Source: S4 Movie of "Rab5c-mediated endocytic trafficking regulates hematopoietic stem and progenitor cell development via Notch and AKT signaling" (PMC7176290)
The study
The authors change the activity of Rab5c, a small GTPase of early endosomes, in zebrafish embryos and examine the production of haematopoietic stem and progenitor cells. These cells arise from endothelial cells in the ventral wall of the dorsal aorta by a process called endothelial-to-haematopoietic transition (EHT).

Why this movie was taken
To follow EHT live in an embryo injected with a translation-blocking rab5c morpholino (label "rab5c MO"); a separate movie shows a control-morpholino embryo. Single panel, trunk region, apparently Tg(kdrl:mCherry/cmyb:GFP). Red: kdrl:mCherry, endothelial cells. Green: cmyb:GFP; the authors count cells positive for both as haematopoietic precursors. Green also appears elsewhere in the trunk. A white arrow marks a cell the authors chose to follow. 60 frames; the printed clock runs from 00:00 to 08:00, probably hours:minutes (unit not stated), so roughly 8 min per frame. Starting age is not stated. Scale bar 100 µm.

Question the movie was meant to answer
How do kdrl and cmyb double-positive cells behave over time in a rab5c knockdown embryo, in number, shape and position?

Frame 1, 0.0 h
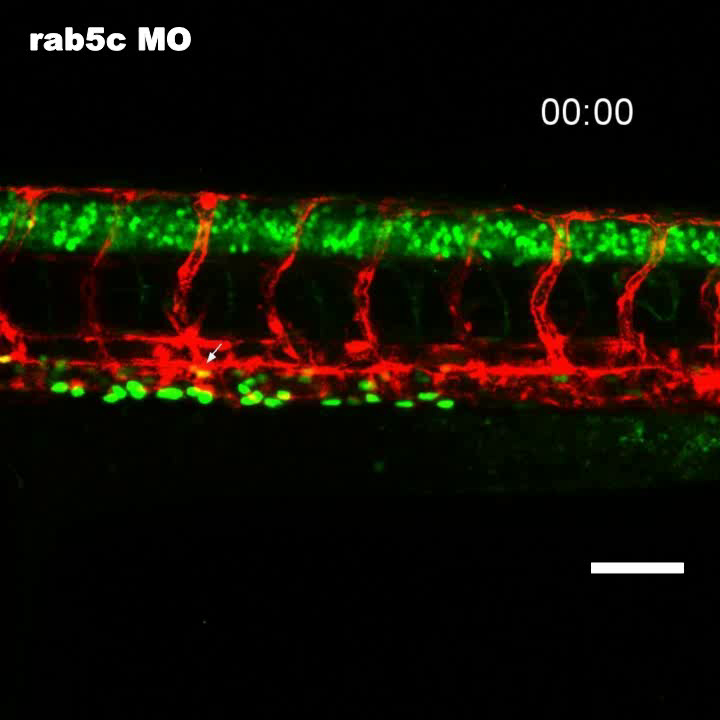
In the trunk of this embryo, the dorsal aorta runs beneath the notochord with the cardinal vein below it, and its floor is where blood stem cells are born. Normally, a flat endothelial cell there switches on haematopoietic genes such as cmyb, bends out towards the vein, rounds up and detaches while its neighbours reseal the wall. Rab5c helps deliver internalised membrane proteins to early endosomes, so its loss could disturb receptor signalling (Notch is one candidate), junction turnover or cell survival. The test is whether cells that begin this transition can complete it.

The vasculature has already been built despite the knockdown: kdrl:mCherry outlines the aorta and vein, and intersegmental vessels, some with paired walls suggesting a lumen, reach the dorsal longitudinal vessel. Haematopoietic specification has at least begun, since the arrowed cell on the aortic floor carries both reporters and is small and compact; one frame cannot show whether it is emerging. A few other double-positive candidates lie nearby, though overlap in projection could mimic some. cmyb:GFP also marks the neural tube, and the bright oval cells along the ventral edge mostly lack kdrl, so they are probably pronephric multiciliated cells rather than precursors.

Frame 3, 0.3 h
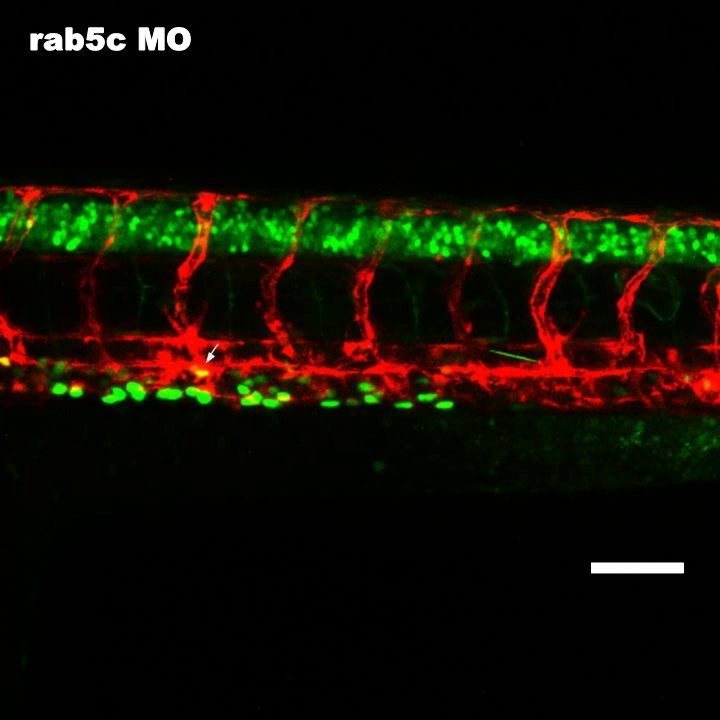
Blood is already flowing through this aorta and vein, so the rab5c-depleted vessels are open and the floor cells should feel the shear that, in other zebrafish work, supports haematopoietic emergence. At about 0.1 h a string of cmyb:GFP spots appears in the vein and is gone by the next frame; at 0.3 h a thin GFP streak crosses the aortic lumen. Both are probably circulating cells caught during scanning, and the string may be one cell recorded repeatedly, so neither counts as new precursors.

The arrowed double-positive cell stays on the aortic floor without clear bulging or release, which is uninformative after only about 16 minutes because EHT normally takes hours. The ventral oval cells also hold position, fitting resident pronephric cells. Beside one intersegmental vessel, a thin kdrl:mCherry process becomes clearer, perhaps an endothelial sprout still extending.

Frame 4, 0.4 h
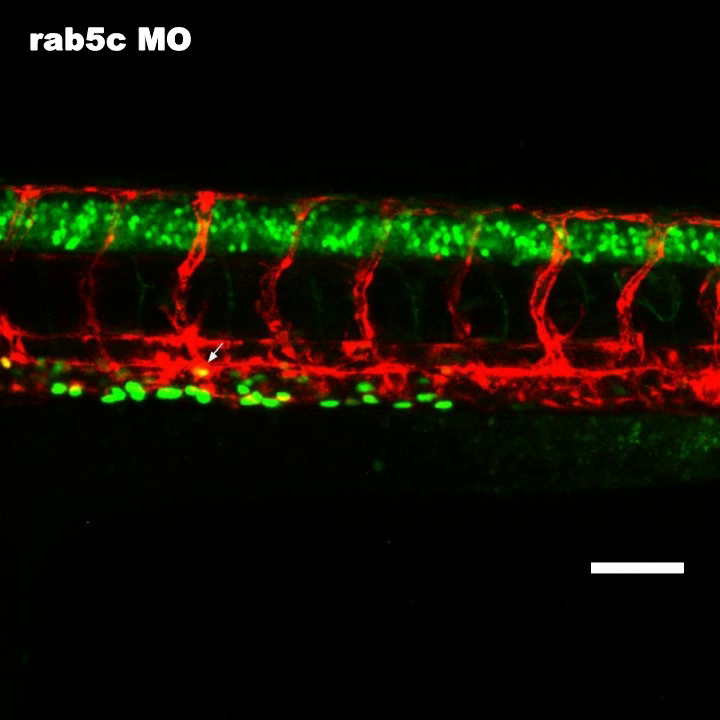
The arrowed precursor is still held in the aortic floor: it keeps both reporters and its place beneath the same intersegmental vessel, lying as a narrow body along the wall, and its slight change in outline is no larger than frame-to-frame variation. Rab5c depletion has therefore not made this cell lose cmyb:GFP or leave the wall so far, but 8 minutes more is too short to tell a stalled EHT from a normal, slow one.

The GFP streak in the aortic lumen has gone, which supports a passing blood cell rather than a wall cell. A faint double-positive cell several segments away, by contrast, has sat in the aortic floor with steady cmyb:GFP since 0 h, so it is resident and a reasonable second precursor candidate. Near the base of the next intersegmental vessel, faint GFP overlaps the floor in every frame so far, but its position and brightness waver, so chance overlap remains possible there.

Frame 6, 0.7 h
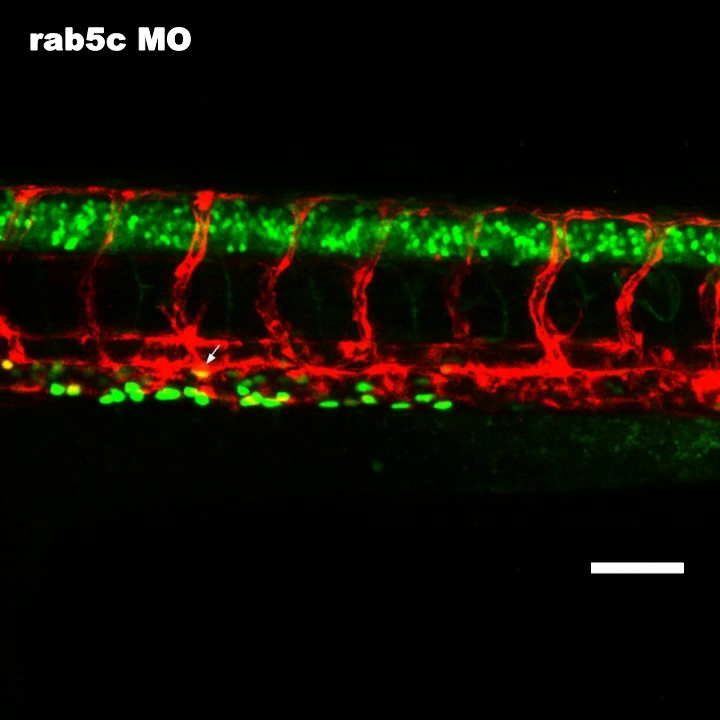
The arrowed precursor stays embedded in the aortic floor with both reporters on, and shows no start of EHT. It is a narrow body stretched along the wall, roughly 13 µm long and 6 µm deep, as it has been since 0 h; a slightly flatter look at 0.7 h falls within the variation between frames. This elongated shape fits a floor cell that has not yet contracted or bent towards the vein. The cell has not rounded up or detached.

The distant double-positive cell has now kept its place and its faint cmyb:GFP on the aortic floor for about 40 minutes, which argues against a passing blood cell. The spot near the next intersegmental vessel is harder to follow against the bright wall, so it remains doubtful. At the field's edge, another double-positive cell remains compact and bright. Rab5c depletion has therefore caused no visible loss of the clearest candidates so far, although their EHT remains untested.

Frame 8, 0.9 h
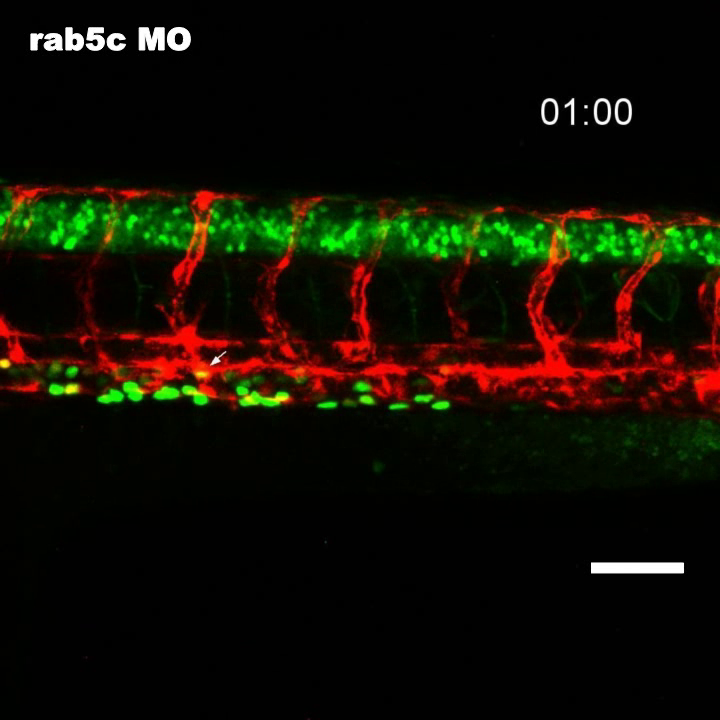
The arrowed precursor has still not begun a clear exit from the aortic floor by 1 h on the printed clock. It keeps both reporters and remains about twice as long along the wall as it is deep, with no bend towards the vein. Wall junctions presumably still hold it, though an hour is too short to call it stalled.

The distant double-positive cell has now kept its place on the aortic floor for nearly an hour with unchanged cmyb:GFP, strengthening its case as a resident precursor. A faint spot near the intersegmental vessel next to the arrowed cell is easier to see again, but remains doubtful. In the vein region, a GFP spot appears below the distant cell at 0.8 h and is gone a frame later, fitting a circulating cell. Another lights up on the opposite side of the arrowed cell at 0.9 h; without a history in earlier frames, it is probably a similar passer-by.

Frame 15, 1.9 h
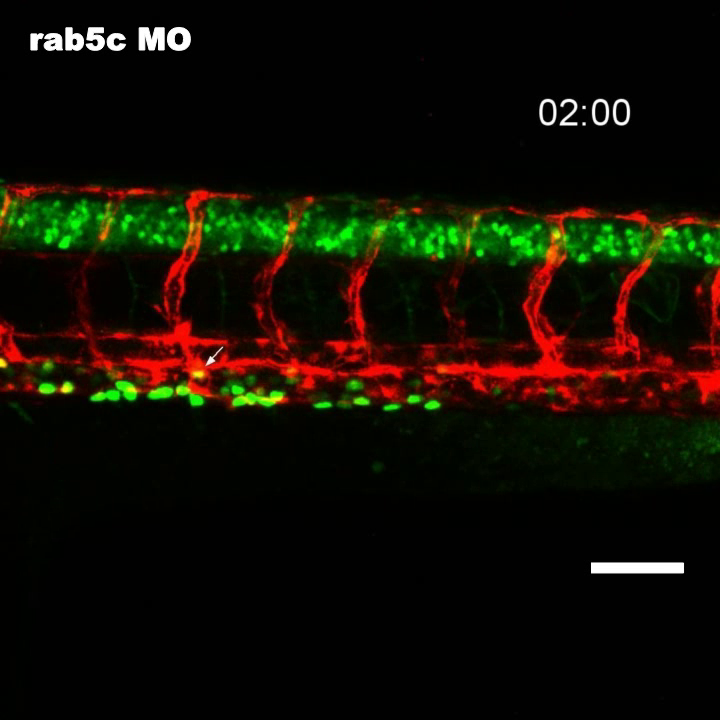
The arrowed precursor is still held in the aortic floor at 2 h on the printed clock, with no visible progress through EHT. It stays elongated along the wall, carries both reporters and moves only with the slight drift of the whole trunk, neither bending into the space below nor losing cmyb:GFP. Rab5c-depleted cells can therefore hold this state for at least two hours, but normal emergence can also be slow, so arrest is not shown.

The distant double-positive cell also persists, faintly, and the spot by the neighbouring intersegmental vessel is visible again, making it a somewhat better candidate. Farther along the floor, a very faint double-positive patch appears at 1.2 h and then stays; so sudden a start suggests a cell that arrived or came into focus. The vein spot of 0.9 h was gone by the next frame, so it was a passer-by, as were spots beneath the distant cell at 1.1 h. A GFP spindle about 30 µm long lies across the aortic lumen at the mouth of one intersegmental vessel at both 1.4 and 1.5 h, then disappears: either a blood cell lodged there briefly or two passed. A thin kdrl:mCherry process at the foot of the arrowed cell's intersegmental vessel is lost, and its partner shortens, suggesting retraction.

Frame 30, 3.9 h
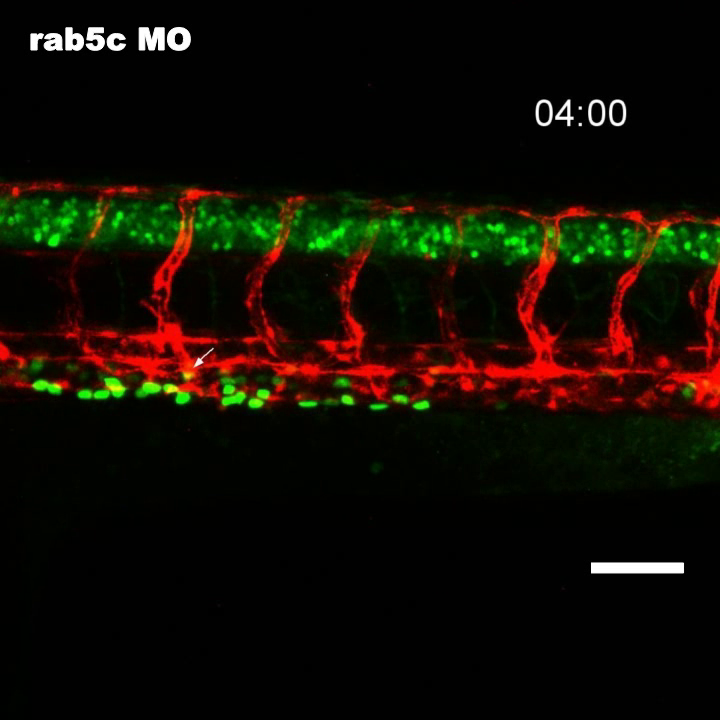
The arrowed precursor has stayed in the aortic floor for four hours without completing EHT, but it is changing shape. It has shortened along the wall, from about 12–13 to 10 µm, while becoming slightly deeper, so it is less stretched than before. That is what early contraction of an EHT cell could look like, although a turn in depth could do the same. It keeps its kdrl overlap and its distance from the pronephric cells below, so it has not dropped towards the vein. Its cmyb:GFP has dimmed since 2.8 h but wavers between frames, so it could be losing expression or shifting out of focus. A much fainter GFP spot is now distinct just above it in the wall, perhaps a neighbouring cell.

The distant double-positive cell persists faintly, and so does the dim overlap beside the neighbouring intersegmental vessel, with no release from either. Some ventral GFP cells have lost their apparent kdrl overlap, supporting chance projection. GFP spots in the aortic lumen and vein still come and go with flow; a new one in the distant vein region needs to persist before it counts.

A thin endothelial process remains beside the arrowed cell's intersegmental vessel, but its former partner has not returned, so endothelial cells there both keep and withdraw processes.

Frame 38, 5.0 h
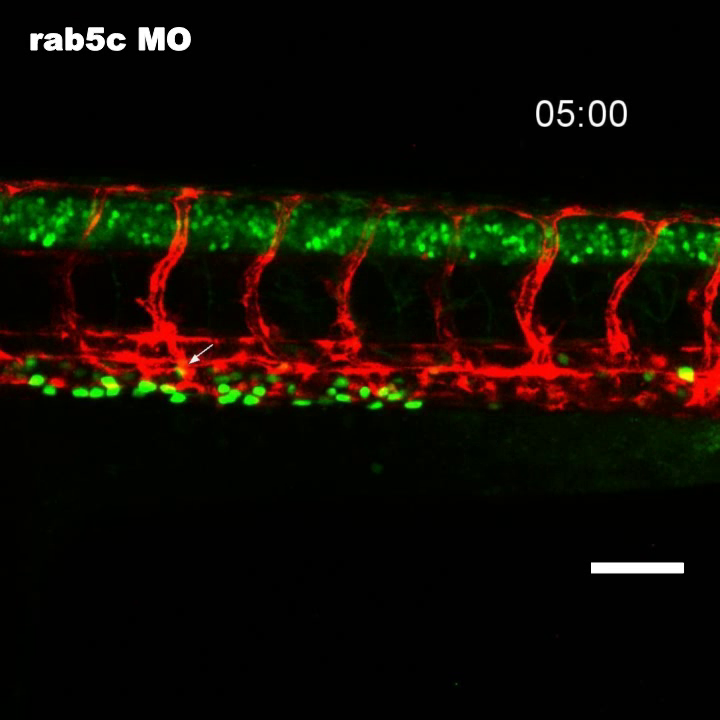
The arrowed precursor has not completed EHT at 5 h, but it no longer sits wholly within the wall. Its cmyb:GFP patch has tilted and now reaches past the edge of the dense kdrl:mCherry into the dark space beside and below it, with no released cell beyond. Partial bulging would produce this, as would a nearby kdrl cell shifting off it. Its GFP stays dimmer than at 2 h and flickers, without a steady fall, and no fragments are visible that would show death.

Far along the trunk, a large, bright cell apparently carrying both reporters appears at 4.1 h in the vein just beneath the aortic floor, shifts about 13 µm dorsally to straddle the floor by 4.5 h, and stays. A smaller double-positive body joins its underside at 4.6–4.7 h. GFP does not build up that fast, so these cells probably arrived by flow or migration, or moved into the imaged depth; their birthplace was not seen. Dim GFP spots in the vein nearby change position or vanish between frames, so they are probably passing cells. Circulation continues: GFP streaks cross the aorta at 4.3 h and, elsewhere, at 4.7 h, and a cluster of GFP spots appearing ventrally at 5.0 h must persist before it counts as new resident cells.

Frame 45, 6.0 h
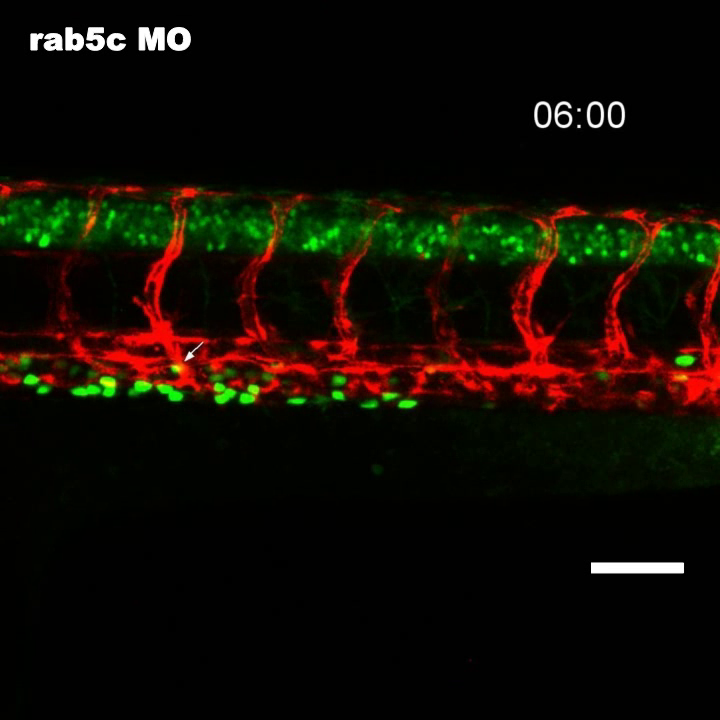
The arrowed precursor remains attached to the aortic floor at 6 h, and no released cell lies below it. Its cmyb:GFP has recovered from the dimness of 5 h to about its early brightness, so that dimming was probably focus or flicker rather than lasting loss. The cell is shorter than at the start, and its lower side still projects past the dense kdrl:mCherry of the wall.

More happens at the far end. The bright cell on the aortic floor stretches dorsally at about 5.7 h; by 5.8 h a GFP oval with little kdrl:mCherry lies about 17 µm above a small, double-positive body left on the floor. The floor showed no such body before the bright cell arrived, and a second one had joined it at 4.6–4.7 h, so two adjacent cells coming apart is the likeliest reading. Division or partial emergence is possible, but EHT normally bends away from the lumen.

A dimmer GFP cell moves steadily along the aortic floor towards the arrowed cell, covering roughly 50 µm in an hour. That slow pace fits crawling, perhaps by a leukocyte or an already emerged progenitor, so motility is not abolished in all GFP cells. The 5 h ventral cluster was gone by the next frame, so those were passing cells.

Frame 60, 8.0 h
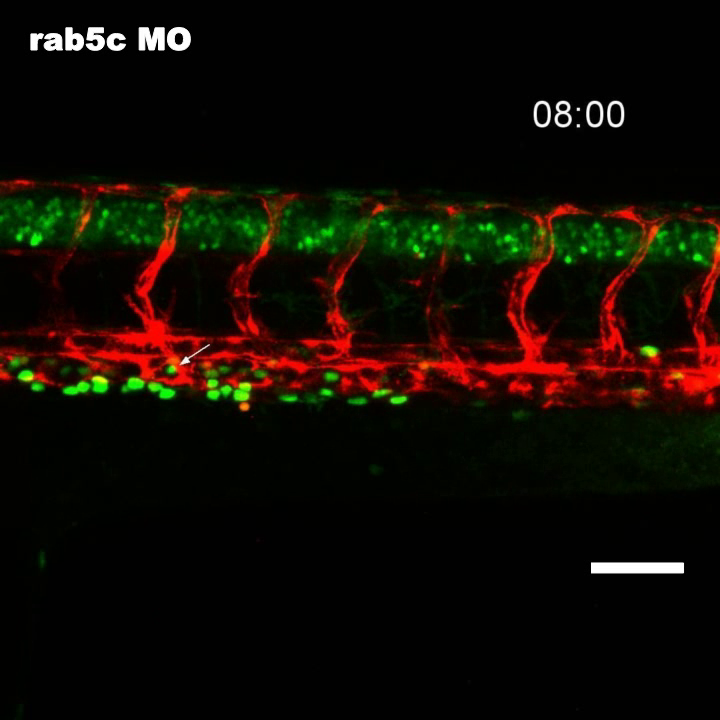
The arrowed precursor finally changes, but it does not complete a clear EHT. Between about 6.1 and 6.9 h its cmyb:GFP body becomes round, about 9 µm across, and loses most of its kdrl:mCherry overlap as it comes to lie in the dark space just under the wall. It keeps its GFP, so this is not simple loss of identity, but through 8 h it stays against the floor and comes no closer to the pronephric cells than a couple of micrometres. A faint double-positive spot above it becomes clear again from 7.2 h. Such a spot was visible hours earlier, which favours a neighbouring wall cell over a fresh division. Rounding with loss of kdrl overlap fits partial emergence; early death without fragments, or separation of overlapping cells, also remains possible.

A compact body with strong kdrl:mCherry and weaker GFP appears below the pronephric cells at 7.5 h and stays. Its sudden arrival outside the aortic floor suggests a migrating leukocyte or dying cell rather than local EHT.

At the far end, the GFP oval climbs towards the aortic roof, then crawls about 50 µm towards the arrowed cell's end between 6.4 and 7.3 h and halts, while the double-positive body on the floor stays put. A second bright cell, carrying both reporters, appears in the vein below at about 6.6 h, sends out a process and crawls nearly 40 µm the same way before fading from view. Over eight hours, I see no sustained rise in floor precursors; attributing this to Rab5c loss requires the control movie.

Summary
Blood stem cells arise when endothelial cells in the aortic floor switch on haematopoietic genes such as cmyb, bend out of the wall and detach. Rab5c serves early endosomes, so its depletion could disturb the signalling, junction turnover or survival this step needs. Here the aorta, vein and intersegmental vessels are built and carry flow, and at 0 h the arrowed floor cell already carries both reporters, so specification had begun. This cell lies stretched along the wall for about two hours, then shortens; its cmyb:GFP dims from about 3 to 5 h and recovers. Between 6.1 and 6.9 h it rounds up and loses most of its kdrl overlap just beneath the floor, but does not leave by 8 h. A fainter double-positive cell stays in the floor throughout. At the far end, bright cells arrive from 4.1 h, and two of them later crawl along the aorta and vein. Other GFP cells come and go with flow.

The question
The movie answers this partly. Double-positive cells are few and do not increase steadily: by one measure, 1–4 patches along the floor at any time, against 13–19 in the control movie, which images a more tailward region of one embryo. The arrowed cell goes from elongated (0.0 h) to a round, kdrl-poor body (8.0 h) without unambiguous release. Several marked control cells also wait in the floor for about seven hours, but by 8 h some are round, kdrl-poor bodies clearly below it. The long wait is therefore not itself a defect; scarcity of precursors is the stronger contrast. Slow emergence, arrest, early death and separation of overlapping cells cannot be told apart. The far-end cells (5.0 and 8.0 h) are mobile, but their birthplace was not seen. Projection makes some double labelling uncertain. Blaming Rab5c loss requires more embryos, matched regions and rescue.

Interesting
1. Endothelial cells put out short horizontal processes midway along several intersegmental vessels, clearest after 6 h. The control shows the same kind at the same level, longer and nearly linking neighbouring vessels by 8 h, so this is not excess sprouting. They probably run along the horizontal myoseptum, where venous sprouts supply lymphatic precursors (PMC8205915). The morphant's shorter ones could mean delay, a different region or weaker VEGF receptor signalling. I am fairly sure of the difference, unsure of the cause. Compare stage- and region-matched embryos with a lymphatic reporter.

2. The ventral GFP cells, probably pronephric, creep along the trunk. Those farthest from the arrowed cell shift towards its end by roughly 25–30 µm more than nearby vessels in 8 h; similar control cells shift roughly twice as far. Pronephric cells migrate collectively towards the head at about 6–7 µm per hour (PMC3399848), so this is probably normal migration, perhaps slower here; uneven trunk growth and differing regions are alternatives. Confidence is moderate. Track them with a pronephric reporter and somite landmarks.

3. A compact body, strong in kdrl and weaker in GFP, appears below these cells at 7.5 h and persists. It could be a dying precursor, a migrating cell or a leukocyte that engulfed debris. Double-positive cells also wander outside the vessels over the control's yolk region, so a migrating cell needs no knockdown defect. Confidence in its identity is low. Test with live annexin V and a macrophage reporter.

